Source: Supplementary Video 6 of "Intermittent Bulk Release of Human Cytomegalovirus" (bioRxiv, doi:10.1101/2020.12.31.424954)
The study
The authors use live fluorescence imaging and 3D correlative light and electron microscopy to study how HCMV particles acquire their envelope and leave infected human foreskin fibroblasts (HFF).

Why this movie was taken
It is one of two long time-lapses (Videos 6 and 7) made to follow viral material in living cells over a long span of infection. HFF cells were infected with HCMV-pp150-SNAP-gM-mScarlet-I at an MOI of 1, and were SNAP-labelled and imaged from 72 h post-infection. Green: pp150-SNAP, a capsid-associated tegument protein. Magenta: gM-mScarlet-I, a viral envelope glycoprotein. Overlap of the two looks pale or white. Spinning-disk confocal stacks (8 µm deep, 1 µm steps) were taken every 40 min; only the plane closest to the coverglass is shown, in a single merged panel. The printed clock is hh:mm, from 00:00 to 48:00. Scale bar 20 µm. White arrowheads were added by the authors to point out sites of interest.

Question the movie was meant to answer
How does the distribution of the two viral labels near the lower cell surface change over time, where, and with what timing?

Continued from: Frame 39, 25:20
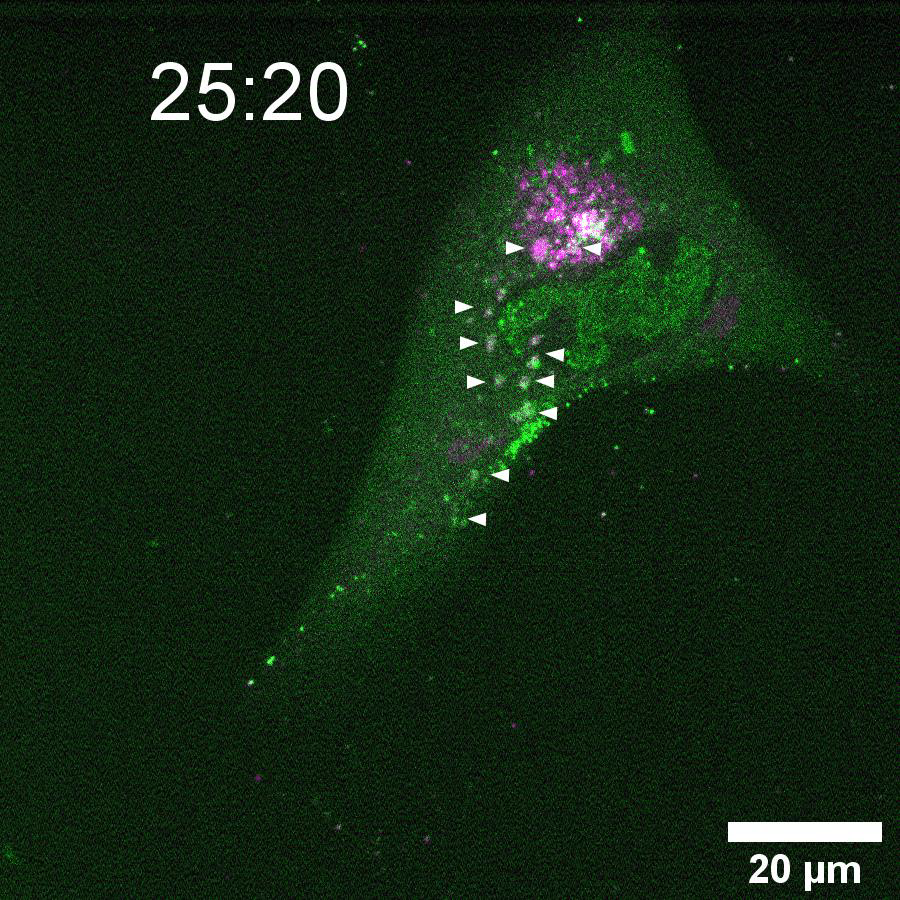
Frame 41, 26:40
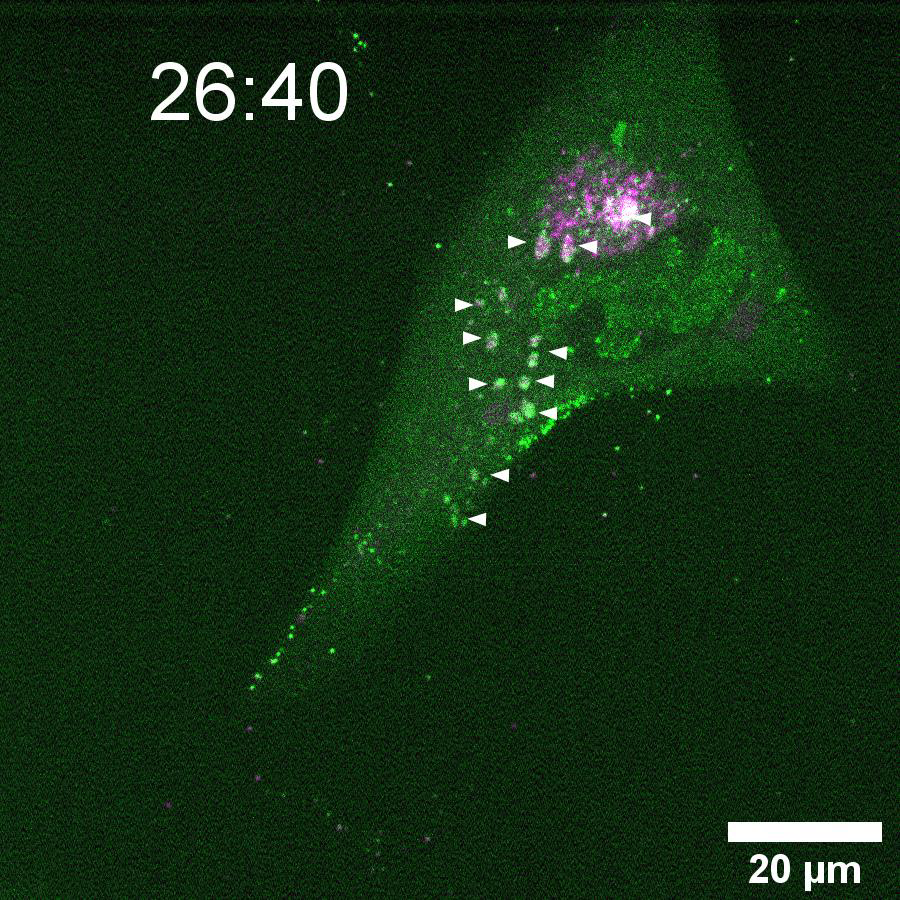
The cell is leaving two more bodies carrying both pp150 and gM at its underside. The gM-rich body whose identity was uncertain at 25:20 holds position, as does a neighbour that stands out by 26:00, while the assembly compartment advances about 6 µm, slower than before. Both are elongated, 4–5 µm long, and by 26:40 lie at its trailing edge, so they were probably anchored before it moved off. The first gains pp150 relative to gM by 26:00, then no further. Its gM barely changes, so this is pp150 coming up in the plane or being added, and not evidence of gM dispersing after fusion. The brightest cluster moves with the compartment, mostly before 26:00, so it is probably still cargo.

At 26:00 older deposits sharpen, as do isolated particles on bare glass, while the pp150 rod fades and then recovers. This is a brief focus shift toward the glass, which places the deposits lowest in the cell and explains their earlier dimming. The pp150 band thins and lengthens along the concave edge, so its particles are probably redistributing there.

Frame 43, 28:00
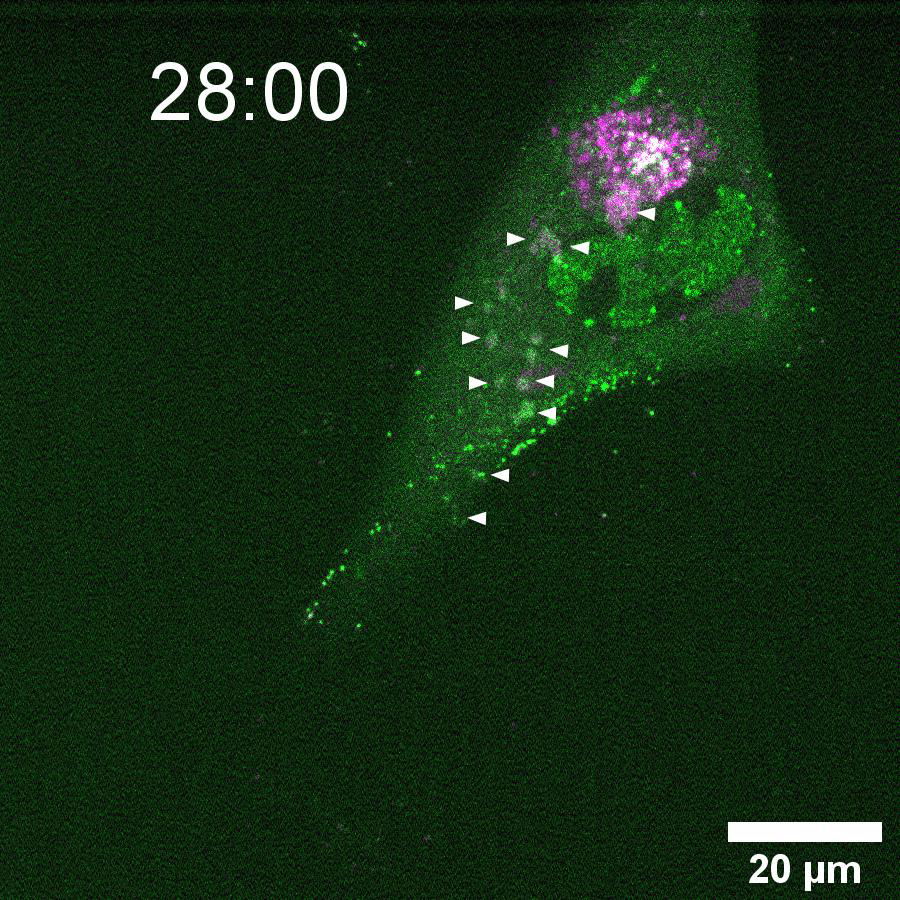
The cell finishes leaving its two newest pp150- and gM-positive bodies behind as it pulls itself forward. The assembly compartment advances about 11 µm, slightly faster after 27:20, while both bodies stay where they were anchored and are clear of it by 27:20. By 28:00 they have become one faint, irregular patch, which could reflect particles spreading after vesicle fusion. However, older deposits of every age and isolated particles on bare glass dim together, while gM in the compartment and granular pp150 within the nuclear outline brighten, so the imaging plane has probably shifted upward. This dimming is therefore weak evidence for gM dispersing.

The brightest cluster travels with the compartment, confirming it as cargo. A gM-rich lobe now projects rearward near the newest arrowhead and may be the next site of delivery, but it could simply be trailing membrane.

The rear process retracts about 12 µm, drawing pp150 puncta with its tip, whereas the marked deposits do not follow. The puncta are thus probably attached to the cell, unlike the substrate-anchored deposits.

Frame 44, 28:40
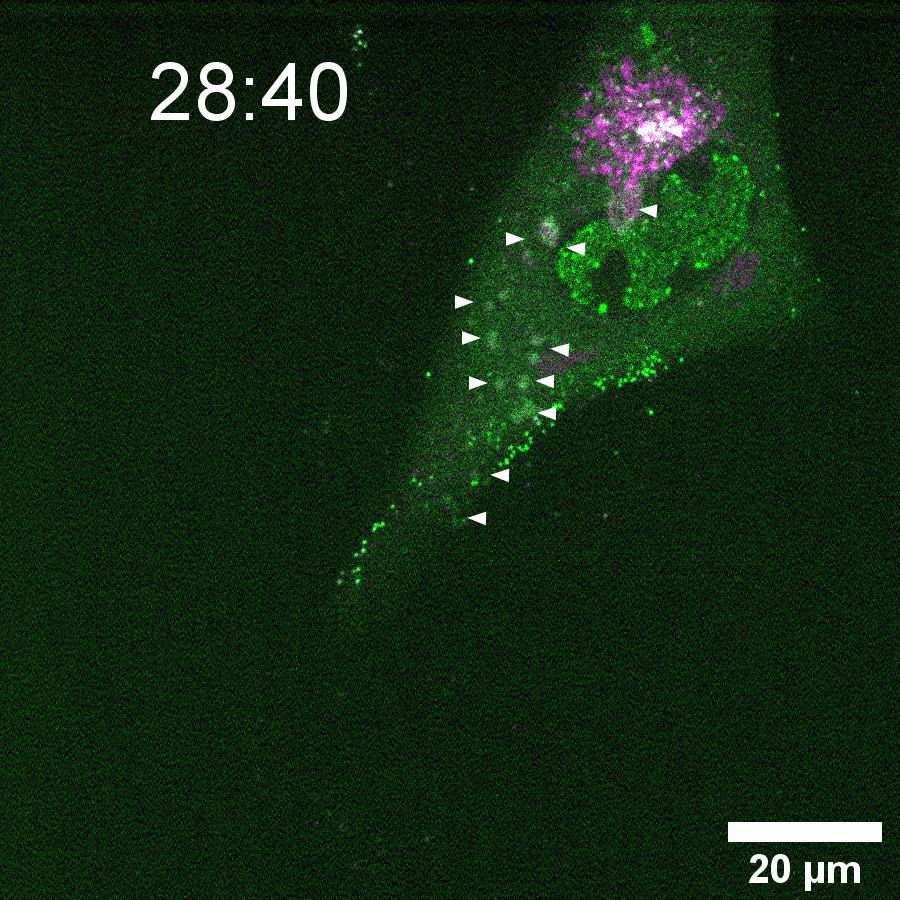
The assembly compartment advances another 5 µm and appears to shed more of its contents. The gM-rich lobe noted at 28:00 stays at its arrowhead, drawn out into a tail about 7 µm long that still touches the compartment. Holding position makes it more likely a newly anchored site than trailing membrane, though a tether remains possible. The tail is mainly gM at this point: gM stands well above its surroundings, pp150 only slightly. Its gM is lower than at 28:00, but the compartment overlapped it then, so this does not show gM leaving the body. It may be a membrane-rich compartment that holds few labelled particles yet.

The previous faint, irregular patch is now a compact body with uneven pp150 and gM, so its blurring at 28:00 probably reflected focus or rearrangement, not particles spreading away. Older deposits remain dim but in place. The brightest cluster condenses and moves forward about 3 µm, so it is still mostly cargo.

The rear process retracts about 6 µm more, again carrying pp150 puncta with its tip, while the concave edge draws in with its pp150 band.

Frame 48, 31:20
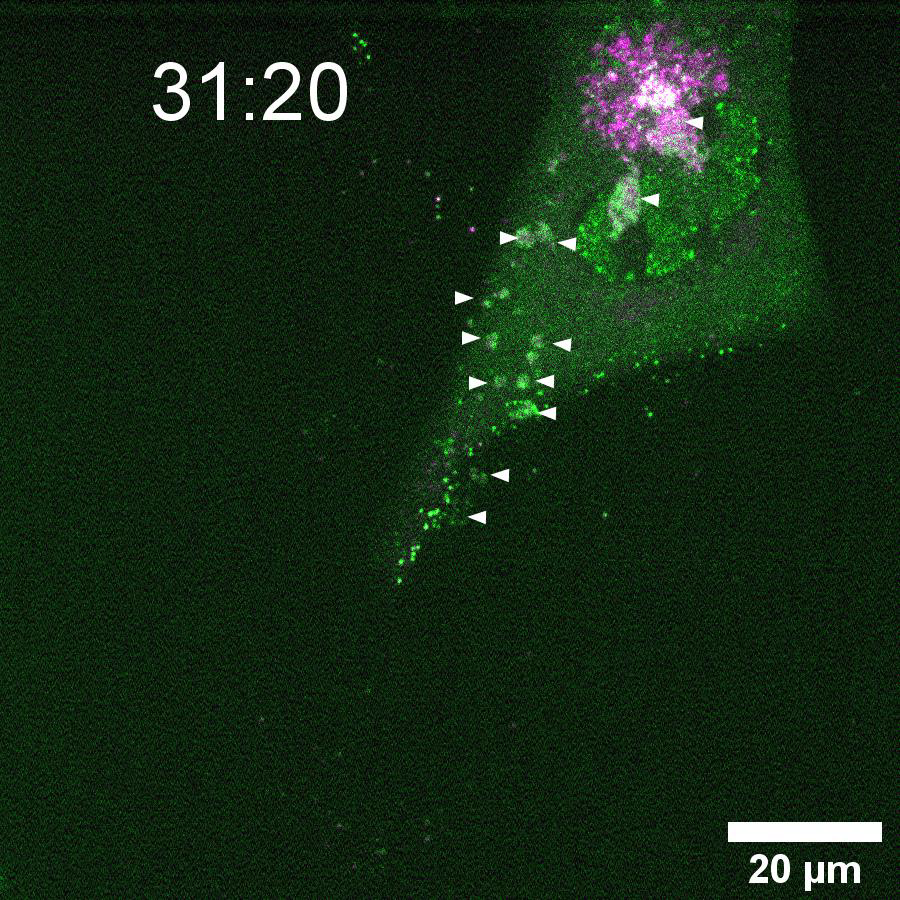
The cell leaves its largest deposit yet at its underside and seems to start another. The assembly compartment advances about 6 µm, while the tail noted at 28:40 stays put beneath the nuclear region. By 31:20 it is a body about 11 µm long, joined to the compartment by at most a thin strand, so it was anchored rather than towed. Its pp150 doubles over this time while its gM stays level. The body is therefore gaining pp150, not losing gM: pp150-bearing particles are probably being delivered to or concentrated at this fixed site. Focus moving back toward the glass could add to the gain, but would be expected to raise both labels.

From 30:00 to 31:20 a pale lobe carrying both labels grows at the compartment's nuclear-facing edge, probably the next delivery site. The brightest cluster still travels as cargo.

The compact deposit of 28:40 breaks into several patches by 30:00, so its particles can rearrange locally. Older deposits sharpen, as particles on bare glass do, while granular pp150 in the nucleus remains bright. The rear process narrows and its tip swings and retracts about 10 µm without dragging the oldest deposits, which now lie at or just beyond its margin.

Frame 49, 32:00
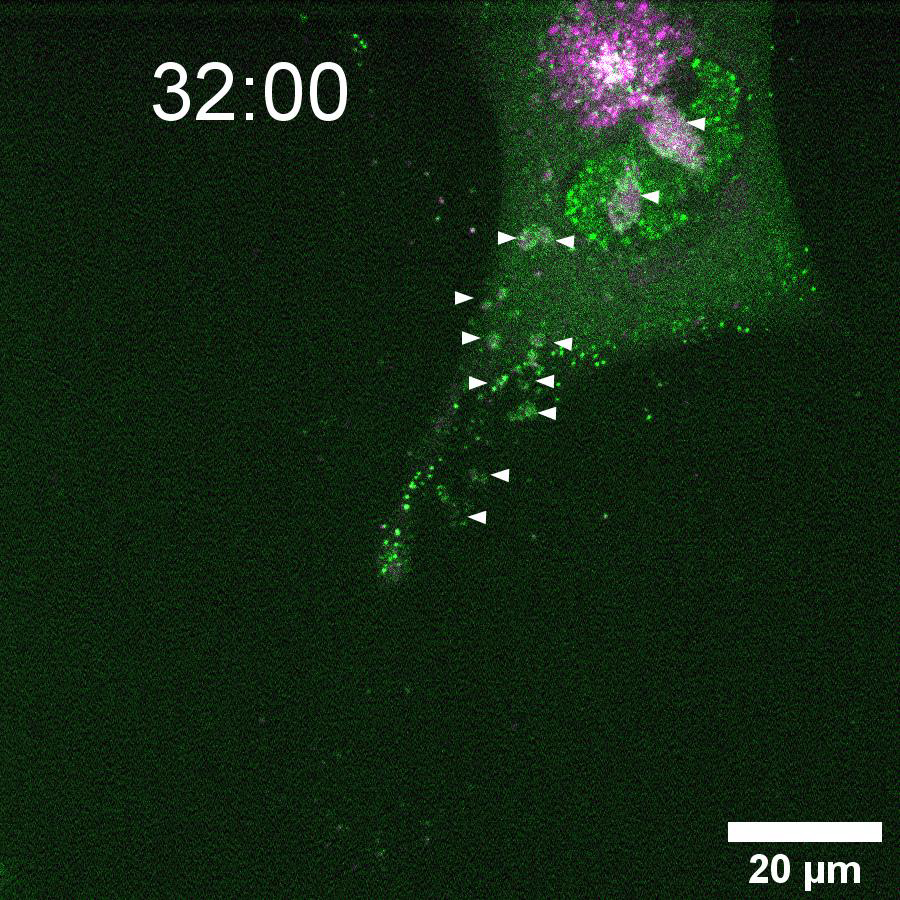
The assembly compartment leaves a second very large body carrying both pp150 and gM at the underside. The compartment advances about 6–7 µm, fast for one interval, while the lobe at its nuclear-facing edge stays near its arrowhead and becomes a distinct body about 15 µm long, still touching the compartment at one end. It probably anchored before the compartment pulled away, stretching or exposing it. The body is longer than the 11 µm deposit I called the largest, and its size suggests many particles or several merged clusters; fusion with the plasma membrane remains unseen.

The 11 µm deposit holds position beneath the moving nucleus. Its gM hardly changes while its pp150 slips by about a fifth. The nucleus, itself unevenly filled with pp150, is passing over it, so this dip may be a change in overlying signal or focus and not loss of particles.

The cell widens its front as its rear process thins to a strand with a swollen, pp150-dotted tip. The oldest deposits now lie outside the strand, consistent with attachment to the substrate.

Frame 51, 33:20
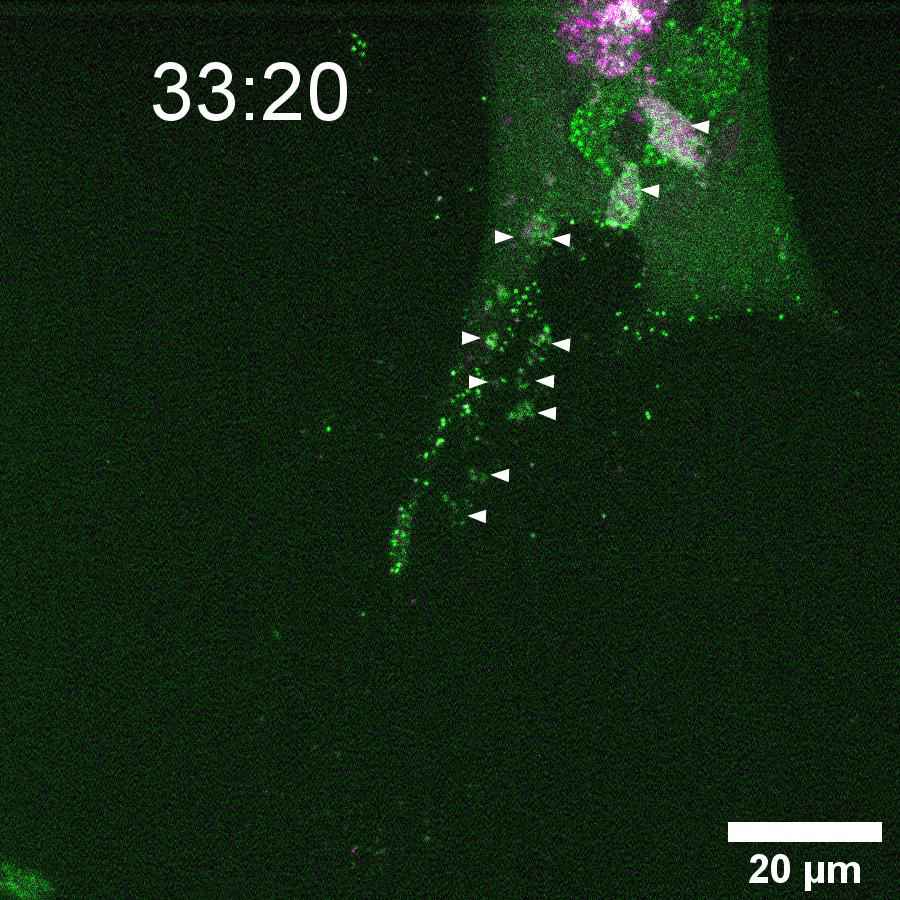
The cell pulls its rear off ground where it has laid virus, and the deposits stay behind. From 32:40 a notch opens in the concave rear edge. By 33:20 it is about 18 µm wide and reaches the lower end of the 11 µm deposit, with cytoplasmic pp150 gone there. Probably this is local retraction, though membrane lifting above the plane would look similar. The notch stops beside two deposits and is lined by pp150 puncta, so attachment there may slow the edge.

The nucleus moves forward about 10 µm, clearing most of the 11 µm deposit. The assembly compartment advances about 8 µm, partly leaving view, and separates from the 15 µm body except for possible gM-bearing remnants. That body holds position, which supports its having been anchored already. In both large deposits pp150 rises by 10–15% while gM is level or slightly lower, without any scattering of particles, and pp150 rims the 11 µm one.

The thinning rear process stays put at its tip, so its adhesion still holds.

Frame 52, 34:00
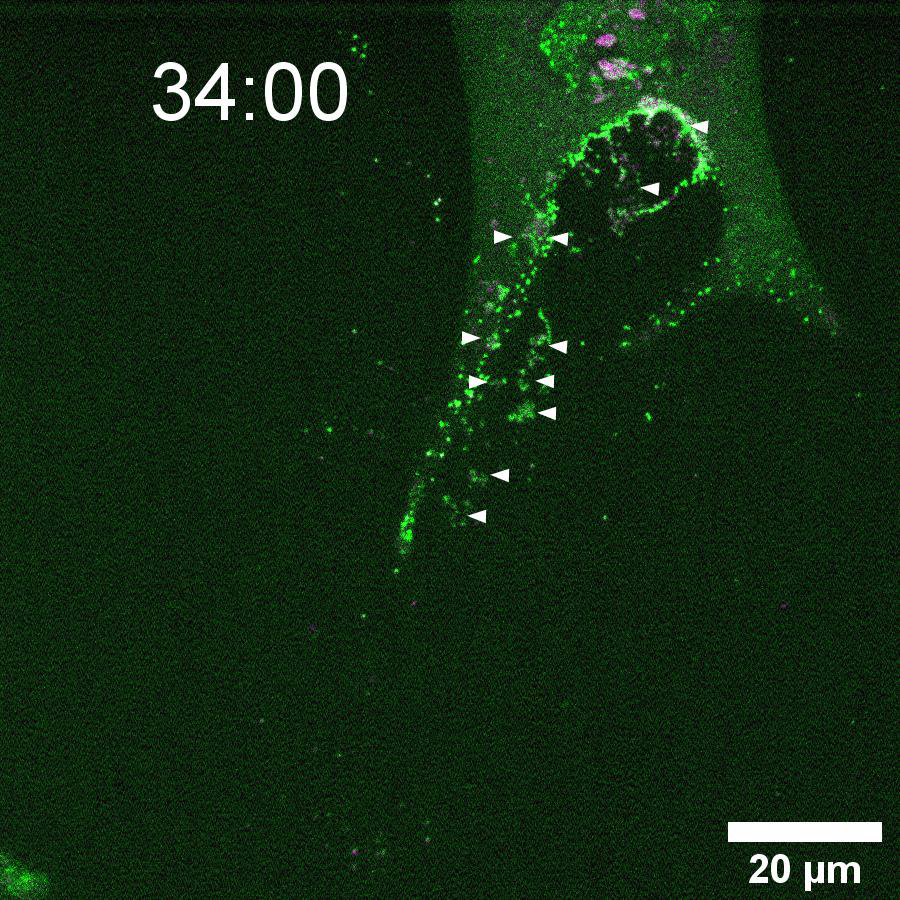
The cell's rear now retracts through its two largest deposits and rearranges them. Within 40 minutes the notch deepens by about 22 µm and widens to about 30 µm, splitting the rear into two arms. The 11 µm deposit loses roughly four-fifths of both labels, leaving scattered remnants and a pp150-lined strand, and the 15 µm body gives way to dark scallops with residual gM-bearing specks. A bright pp150 band, carrying gM near the 15 µm body's former site, now lines the edge. Older deposits and particles on bare glass do not fade, so this is not focus.

Probably the withdrawing membrane swept many particles along, while adhesions pinned it between scallops and tore off the strands. Anchorage of these two bodies was therefore weaker or less complete than their fixed position suggested; their particles may cling to the membrane as well as the glass, or much of the material was still inside the cell. The exposed remnants are consistent with extracellular virus, but fusion is still unseen.

The nucleus jumps forward by about 18 µm and the main compartment leaves view, with several gM-rich bodies trailing. The rear process shortens 2–3 µm, leaving a pp150 punctum behind.

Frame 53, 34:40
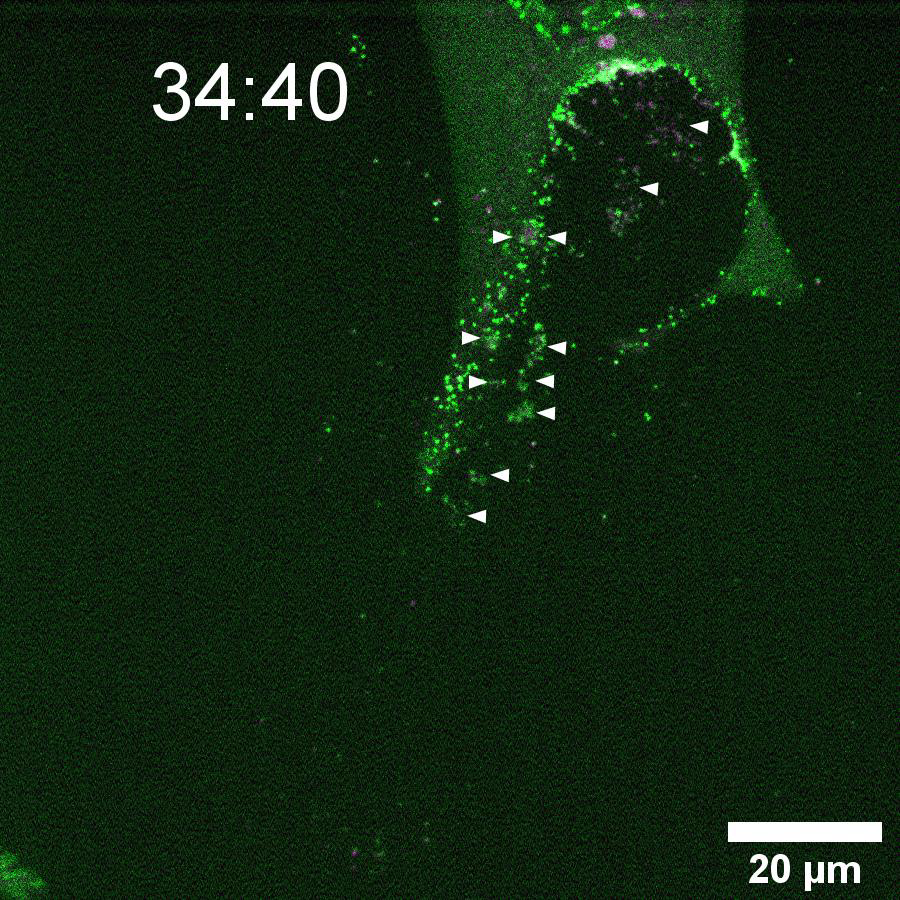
The cell keeps peeling its rear off the virus it has laid down, and more is left on the exposed ground. The notch advances about 6 µm, far slower than before, and its scallops give way to a smoother, pp150-lined edge. Scattered gM-bearing specks of the 15 µm body now lie outside it, and the remnant patch of the 11 µm deposit stays put after losing its pp150-lined strand. The strand probably tore free and recoiled into the bright pp150 node on the edge. Retraction therefore removes part of each deposit, while the firmly attached part remains, as the older deposits do.

Two gM-rich bodies ahead of the edge hold position as the nucleus moves on, so they are probably anchored too. The edge reaches a third, now a pale part of the pp150 band.

Both rear arms shorten, by about 10 µm. The process tip leaves no obvious trail, and the pp150 punctum I described as left behind is gone, so it was probably still tethered.

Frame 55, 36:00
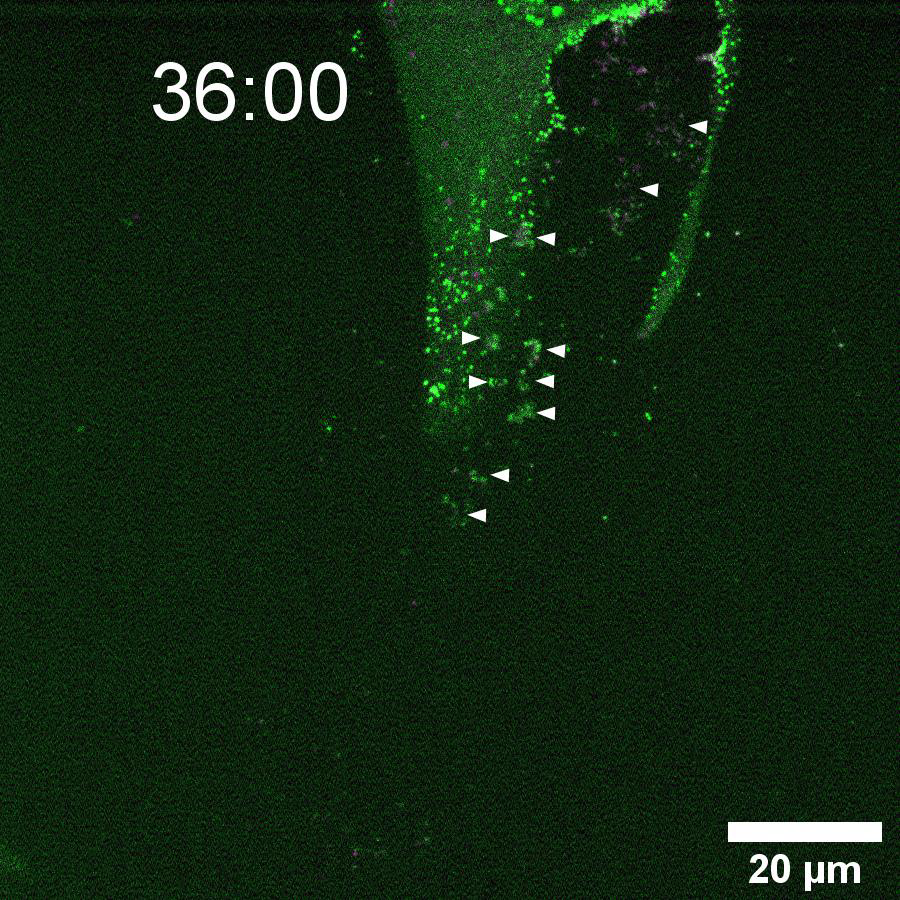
The cell keeps pulling its rear off the virus it deposited, and the deposits already exposed stay on the glass. The notch advances about 10 µm, crossing the nearest gM-rich body that had held position ahead of it. Scattered gM-bearing specks now lie behind the edge near that site, while pale material carrying both labels joins its pp150 band. The edge again seems to remove part of a deposit and leave the rest, as it did with the two large ones.

The triangular arm collapses into a narrow strand, mostly within the first 40 minutes, while its tip shifts only about 6 µm. The outer corner probably lost adhesion while the tip remained attached. A few puncta, some pale, lie where the corner had been and may be particles it left behind.

The other arm shortens about 11 µm, fastest at first, and broadens, so its pp150 puncta spread out. The lower deposits beside it do not move, which still favours substrate attachment. The upper one, at the notch-facing margin, has shifted sideways 1–2 µm with the arm, so it may be held by the cell rather than the glass. Fusion remains unseen.

